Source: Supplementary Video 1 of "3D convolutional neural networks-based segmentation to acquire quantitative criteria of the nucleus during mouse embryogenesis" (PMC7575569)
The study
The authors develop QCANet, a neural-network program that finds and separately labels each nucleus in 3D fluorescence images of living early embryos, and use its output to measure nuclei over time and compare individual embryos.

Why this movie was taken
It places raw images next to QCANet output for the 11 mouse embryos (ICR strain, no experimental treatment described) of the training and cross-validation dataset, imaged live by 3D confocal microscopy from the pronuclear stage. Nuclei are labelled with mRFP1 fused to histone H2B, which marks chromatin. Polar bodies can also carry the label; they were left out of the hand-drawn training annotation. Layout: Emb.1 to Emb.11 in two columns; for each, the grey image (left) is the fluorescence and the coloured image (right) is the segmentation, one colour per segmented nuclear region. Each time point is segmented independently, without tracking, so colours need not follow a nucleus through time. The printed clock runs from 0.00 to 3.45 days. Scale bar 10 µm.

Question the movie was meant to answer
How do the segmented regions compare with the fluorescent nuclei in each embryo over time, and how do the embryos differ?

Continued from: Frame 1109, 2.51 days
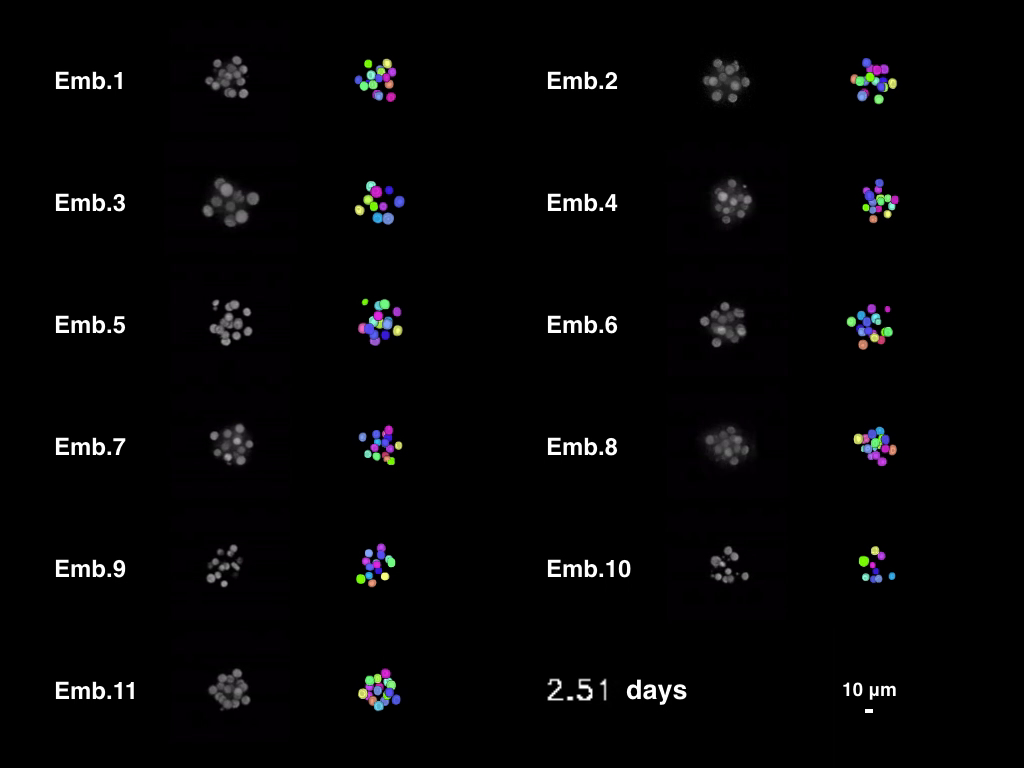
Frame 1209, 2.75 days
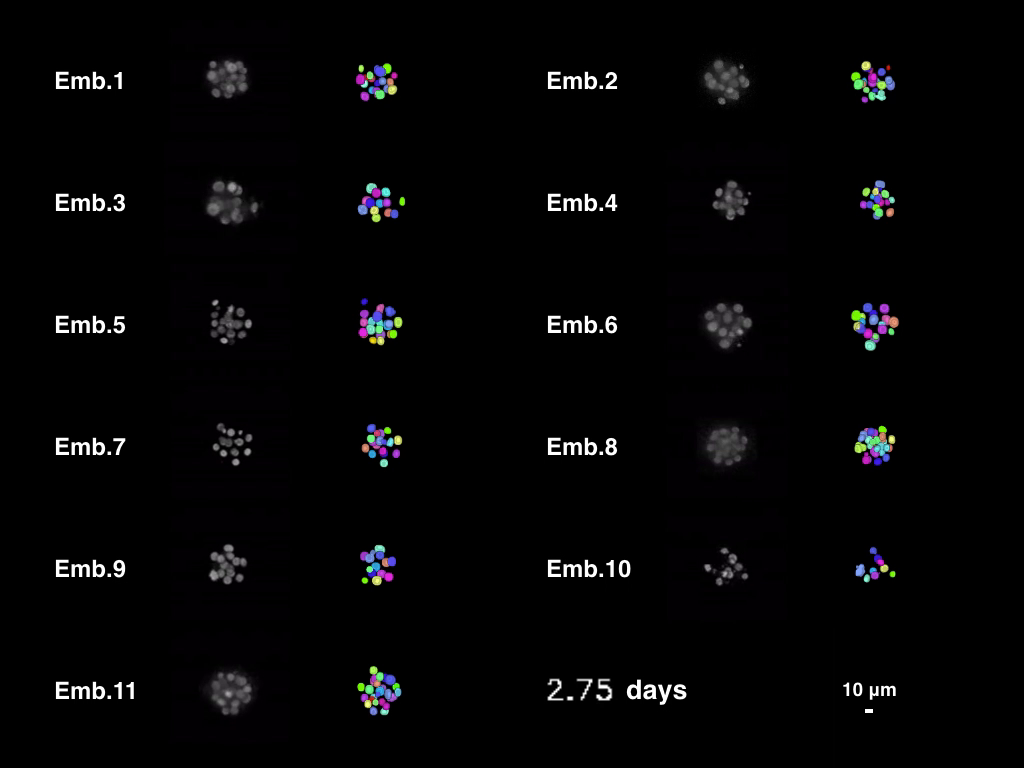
Embryos now span two cleavage rounds: Emb.3 is finishing its fourth division while the leaders carry out the fifth, from sixteen toward thirty-two cells. Emb.8 leads, with condensed nuclei at about 2.55 days and many more, smaller nuclei by about 2.65. Emb.2, Emb.1, Emb.5 and Emb.11 follow from about 2.61 to 2.68 days, each showing condensed plates and then small daughters, roughly 10–12 hours after their last rounds. Emb.4 shows a central plate near 2.63 and Emb.7 another near 2.71, probably their first fifth divisions. Crowded, overlapping nuclei make exact counts unsafe.

Emb.3's blastomeres keep dividing in sequence: one by 2.53 days, and several more at 2.70–2.75, leaving small nuclei among large ones. With the division near 2.45, its fourth round has taken about seven hours.

Emb.9's compact newborn nuclei swell and round up as their chromatin presumably decondenses, and Emb.6 adds few nuclei.

Emb.10 remains near ten regions. Its compact bright body persists throughout, too long for mitosis, so dying or extruded chromatin is likelier. Its large nucleus finally condenses at about 2.71 days, some 31 hours after it formed, so that blastomere was held far longer than its siblings.

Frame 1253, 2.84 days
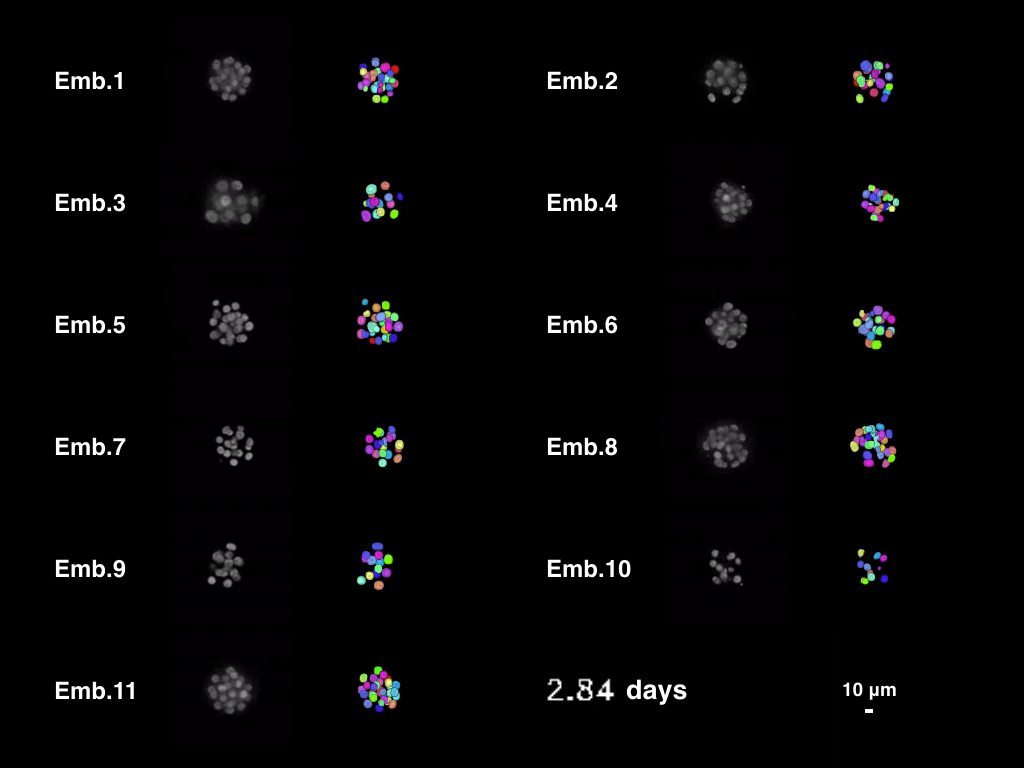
The fifth cleavage is spreading through the mid-group embryos. Emb.8, which divided earlier, keeps roughly thirty nuclei that begin to part around a small dark patch by 2.84 days. Emb.1, Emb.2 and Emb.11 have also gained smaller, tightly packed nuclei. Emb.4's nuclei give small, elongated regions from about 2.76 days, then about twenty by 2.84, some 12 hours after its last round. Emb.6 goes from the mid-teens to about twenty smaller nuclei, although rotation may also expose hidden ones. Emb.7 divides one blastomere at a time, with a clear plate and daughters near 2.78 days, and rises from about fifteen toward eighteen regions, so its fifth round has begun too, with little synchrony.

Emb.5's recently formed nuclei look fuller and rounder, consistent with chromatin decondensing in interphase. Emb.3 and Emb.9 show no clear new round.

In Emb.10, the large nucleus that condensed late breaks into several small, unequal bright pieces at 2.75–2.78 days, with tiny extra regions, before the embryo's nuclei return to a sharp, rounded form. At least this blastomere entered mitosis, but the pieces suggest faulty segregation or fragmentation, and the embryo still has only about ten to twelve regions.

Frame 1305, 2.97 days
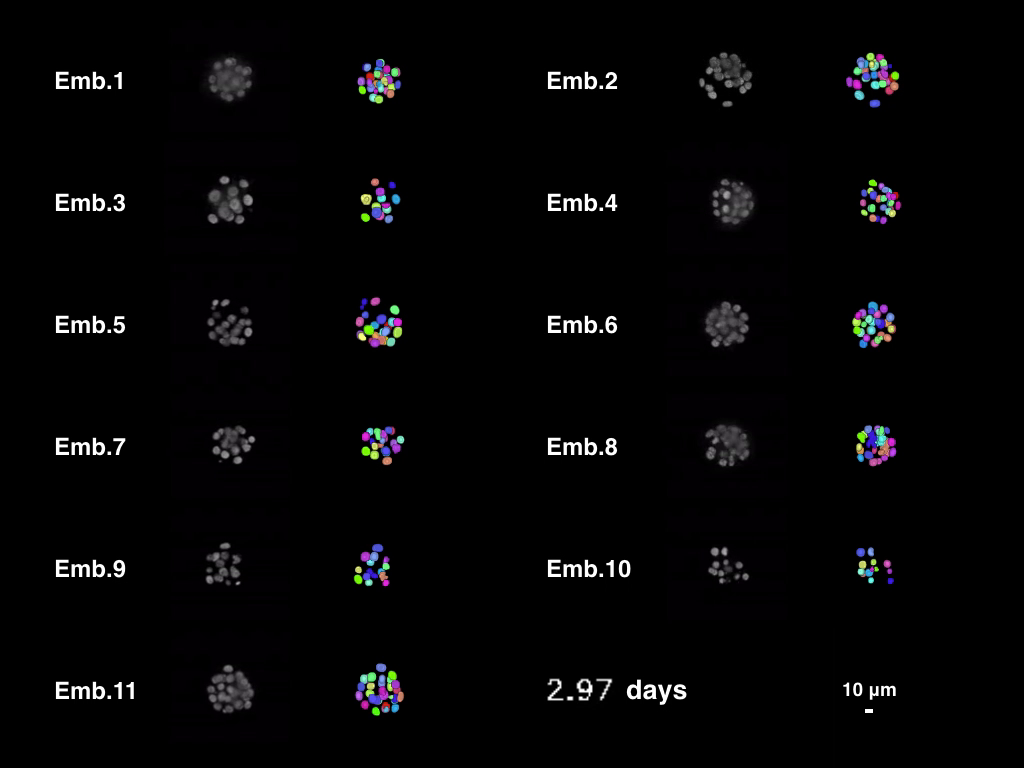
The leading embryos are probably beginning to form a blastocoel, so their nuclei are rearranging as well as multiplying. In mouse embryos near 32 cells, the outer epithelium seals with tight junctions and pumps ions inward, and water follows. Emb.2 enlarges by roughly a fifth in diameter between 2.86 and 2.96 days as oval nuclei move to its margin, which rotation cannot do, so fluid is probably accumulating. A gap opens in Emb.5 by 2.97, and Emb.11 begins to widen.

In Emb.8, nuclei gather in an arc around an empty patch from about 2.86 days. At 2.94–2.97 several of its nuclei turn bright and irregular, and the outline then shrinks by about a tenth as nuclei fill the patch. Its sixth cleavage has probably begun, about nine hours after its fifth, and a small cavity has probably collapsed as the cells divided. Fluid and membranes are unlabelled, so cavities remain an inference.

Emb.6 rises from about twenty to the high twenties by about 2.93 days, which supports true division. Emb.7 continues its scattered fifth divisions. Emb.9 starts its own with small bright daughters from about 2.87, and one outer Emb.3 blastomere divides near 2.91.

Emb.10 becomes hazy at 2.89–2.93 days, then sharp again with about a dozen regions: perhaps another few mitoses, but display scaling also fits.

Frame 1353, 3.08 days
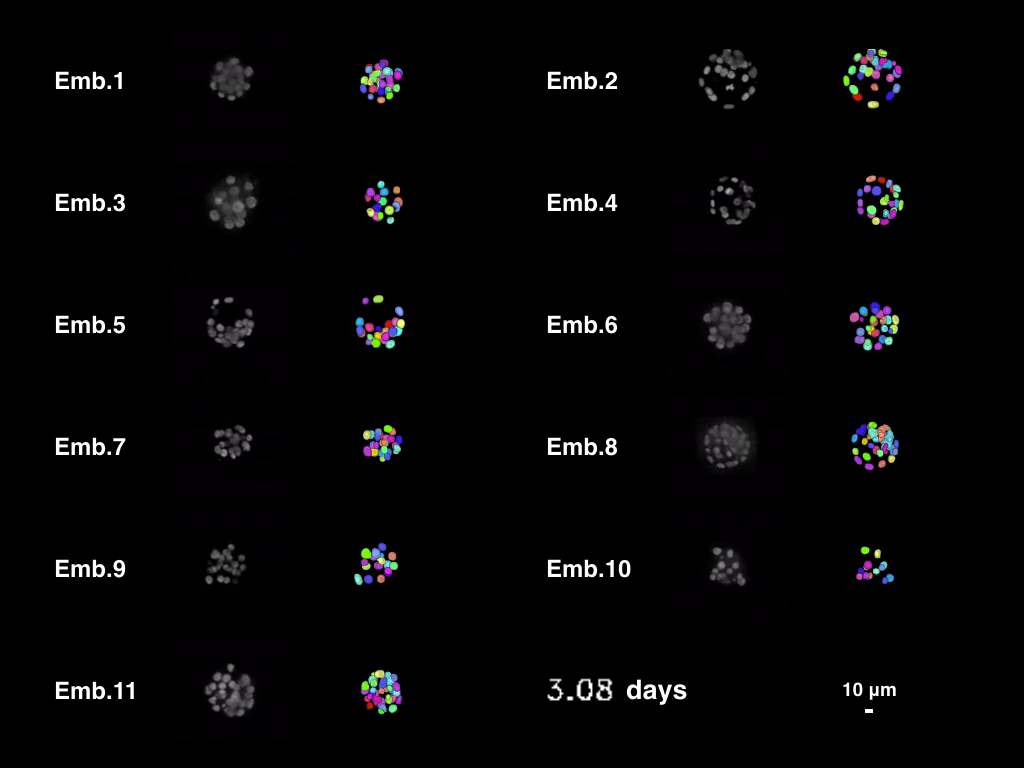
Several leading embryos are now probably inflating a blastocoel, which sorts nuclei into a shell around fluid and a crowded side. Emb.5's gap persists and widens throughout, with a sparse arc of nuclei over it and most nuclei packed opposite, so a real cavity is now more likely than rotation. The packed side probably holds the inner cell mass and the overlying polar trophectoderm, though H2B cannot report cell fate. Emb.2 and Emb.4 open into rings whose outer nuclei look oval or flattened, as expected when fluid pressure stretches the outer epithelium. Emb.8 again spreads oval nuclei around its margin by 3.08 days, so its cavity may be refilling.

Emb.11 also widens, from about 2.98 to 3.07 days, and dark crescents open among its nuclei, probably an early cavity of its own. Bright bars within it near 3.05–3.07, and a compact plate in Emb.2's shell at 3.08, show that outer cells keep dividing while fluid collects.

Emb.9 gains more small nuclei around 2.98–3.03 days as its fifth cleavage proceeds, about 12 hours after its fourth began. Emb.7 reaches more regions by 3.06–3.08, though overlap makes counts unsafe. Emb.1 and Emb.6 stay solid clusters. Emb.3's haze fluctuates without a clear new round, and Emb.10 remains near ten regions.

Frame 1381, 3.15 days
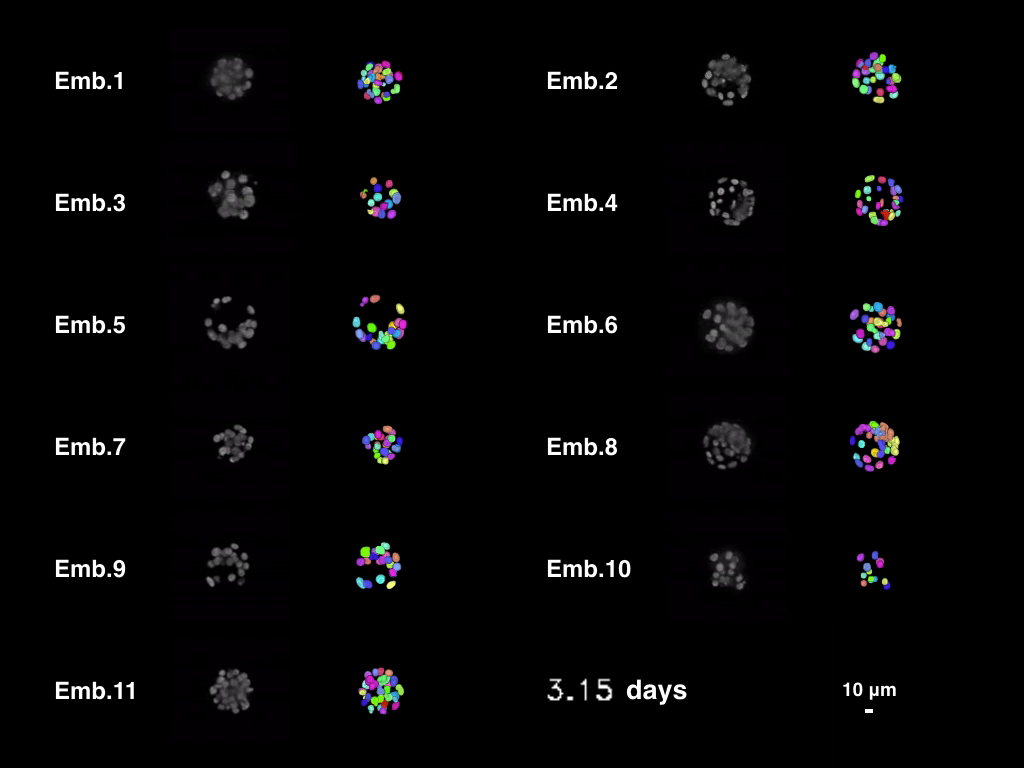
Some leading embryos hold a blastocoel while those of Emb.2 and Emb.11 probably collapse. Emb.2's shell narrows by about a fifth in diameter within an hour, between about 3.10 and 3.13 days, and nuclei fill the gap. Emb.11 narrows by about a seventh over 3.07–3.11, and its dark crescents close. Rotation would not shrink a round embryo, so fluid loss through a transiently leaky outer epithelium is likelier. In Emb.2 it follows directly after a shell cell passes from metaphase to two small daughters, and Emb.11 also contains mitotic bars, so dividing cells may have broken the seal, though the movie shows only that the events coincide.

Emb.5's cavity stays open. In Emb.4, very bright bars at about 3.12 days become paired spots by 3.13, so at least one cell in the shell probably goes from metaphase to anaphase without visible loss of the cavity. The other nuclei dim and recover together, which fits display scaling to this condensed chromatin.

Emb.9 opens a gap by 3.13–3.15 days, perhaps an early cavity, though rotation remains possible. In Emb.6, a few outer nuclei stand apart from the crowded mass as the embryo widens, perhaps another. Emb.8 stays expanded; several nuclei on its crowded side, probably including inner cell mass, share one label, so counts there run low. Emb.10 still has about ten regions.

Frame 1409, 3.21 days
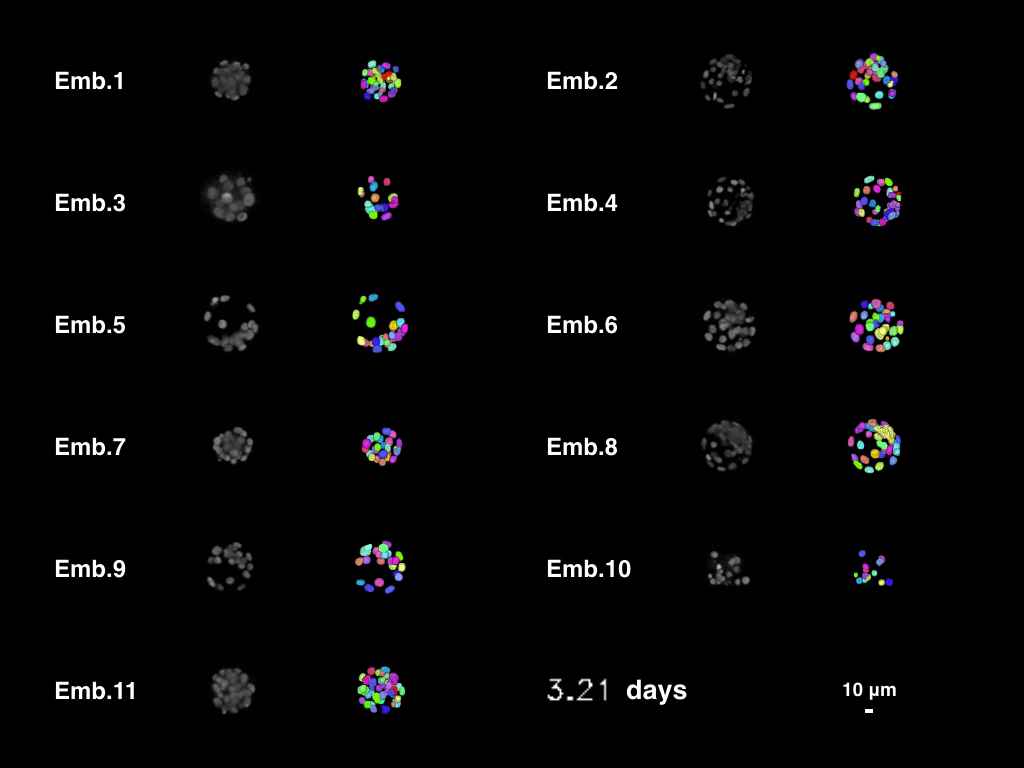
Blastocoel formation is now clearer, because cavities persist or return after collapse. Emb.2 has a gap again by about 3.17 days, and its shell widens steadily beside a dense cluster. Its outer epithelium has therefore probably resealed and resumed pumping fluid within an hour or so, which supports the collapse inferred earlier. Emb.9 keeps its gap throughout and enlarges, with a sparse arc of nuclei opposite the crowded side, so a real cavity is now likelier than rotation. Emb.5 and Emb.8 stay expanded, their packed sides probably containing the inner cell mass. Emb.8's crowded nuclei still share labels. Emb.6 keeps widening, with outer nuclei spaced apart on one side, which fits a small cavity. Emb.11 remains a filled ball after its collapse.

Emb.7 becomes a rounder, fuller ball of nuclei with no lasting gap, consistent with completing its fifth cleavage before a cavity forms.

Emb.3 holds a bright central spot from 3.16 days without clearly gaining nuclei. The spot is smooth, nucleus-sized and brightest in a crescent, so overlapping nuclei explain it better than condensed mitotic chromatin. Emb.10 loses its haze around 3.19 but remains near ten regions, so no new cleavage round is evident.

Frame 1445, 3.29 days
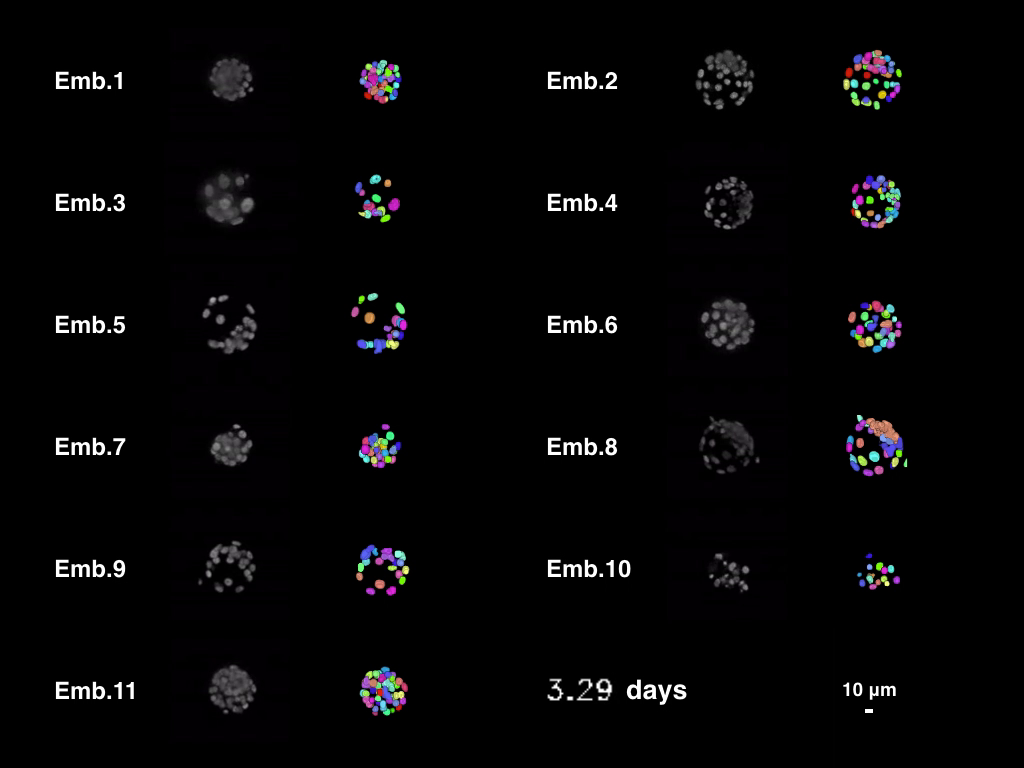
The leading blastocysts are still filling with fluid, and their outer epithelium is stretching. Emb.2's nuclei spread into a wider shell with one dense pole, so its refilling has nearly made up its earlier collapse. Emb.4's nuclei crowd one side of a sparser region, as expected if its cells are polarising into an inner cell mass and a cavity. Emb.8 enlarges by about 15 per cent in diameter and its outer nuclei flatten. From 3.24–3.25 days one or two of its nuclei sit beyond the round outline and stay there, perhaps cells bulging through the zona pellucida or being extruded; the zona is unlabelled. Its crowded side still shares labels. Emb.9 also gains a small outlying body, perhaps a fragment or polar body.

Emb.11 widens again from about 3.26 days, perhaps refilling after its collapse, and Emb.6 stays expanded with spaced outer nuclei. Even slow Emb.3 opens a sparse region from about 3.25 days, with a few oval nuclei at its margin and the rest packed opposite. It may be forming a cavity with far fewer cells than the others, since cavity formation follows developmental time as well as cell number. Emb.1 shows no lasting cavity, and one or two Emb.7 nuclei move out from its ball from about 3.28.

Emb.10 passes through haze at 3.24 and rises to about fifteen smaller regions, so a few cells may have divided or nuclei fragmented.

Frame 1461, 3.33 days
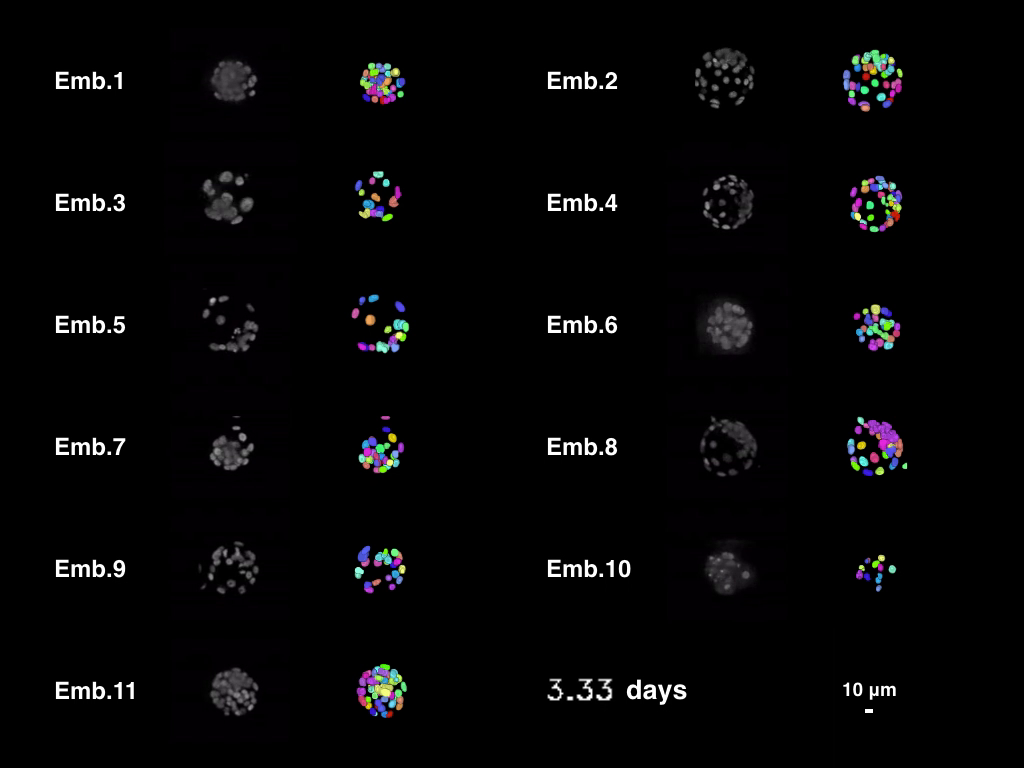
The larger blastocysts hold their expanded form over this hour, while Emb.6 contracts and Emb.7 changes shape. Emb.6's outline narrows by about an eighth by 3.33 days, its spaced outer nuclei crowd together and a haze appears. As in Emb.2 and Emb.11 earlier, a small cavity has probably lost its fluid. Emb.7's displaced nuclei move farther from its ball, and by 3.33 a short line of them, one thin and flattened, reaches the edge of the imaged field. Some cells are probably bulging through a gap in the unlabelled zona pellucida, being pushed out, or stretched over an opening cavity.

Emb.9 begins another mitotic wave: nuclei on its crowded side and in its shell condense into bright bars at 3.32–3.33 days, roughly 11 hours after its fifth cleavage began, so this is probably its sixth. Its cavity stays open.

Emb.4's nuclei spread more evenly around a clearer ring, as expected if fluid keeps accumulating. Emb.5's cavity stays open, with small bright spots on the cavity face of its crowded side, perhaps condensed mitotic chromatin or a dying cell. Emb.3 keeps its sparse region, which supports a cavity. Emb.10 becomes hazy and falls from about fifteen regions to around ten, so its brief rise reflected fragments or unstable segmentation more than lasting divisions.

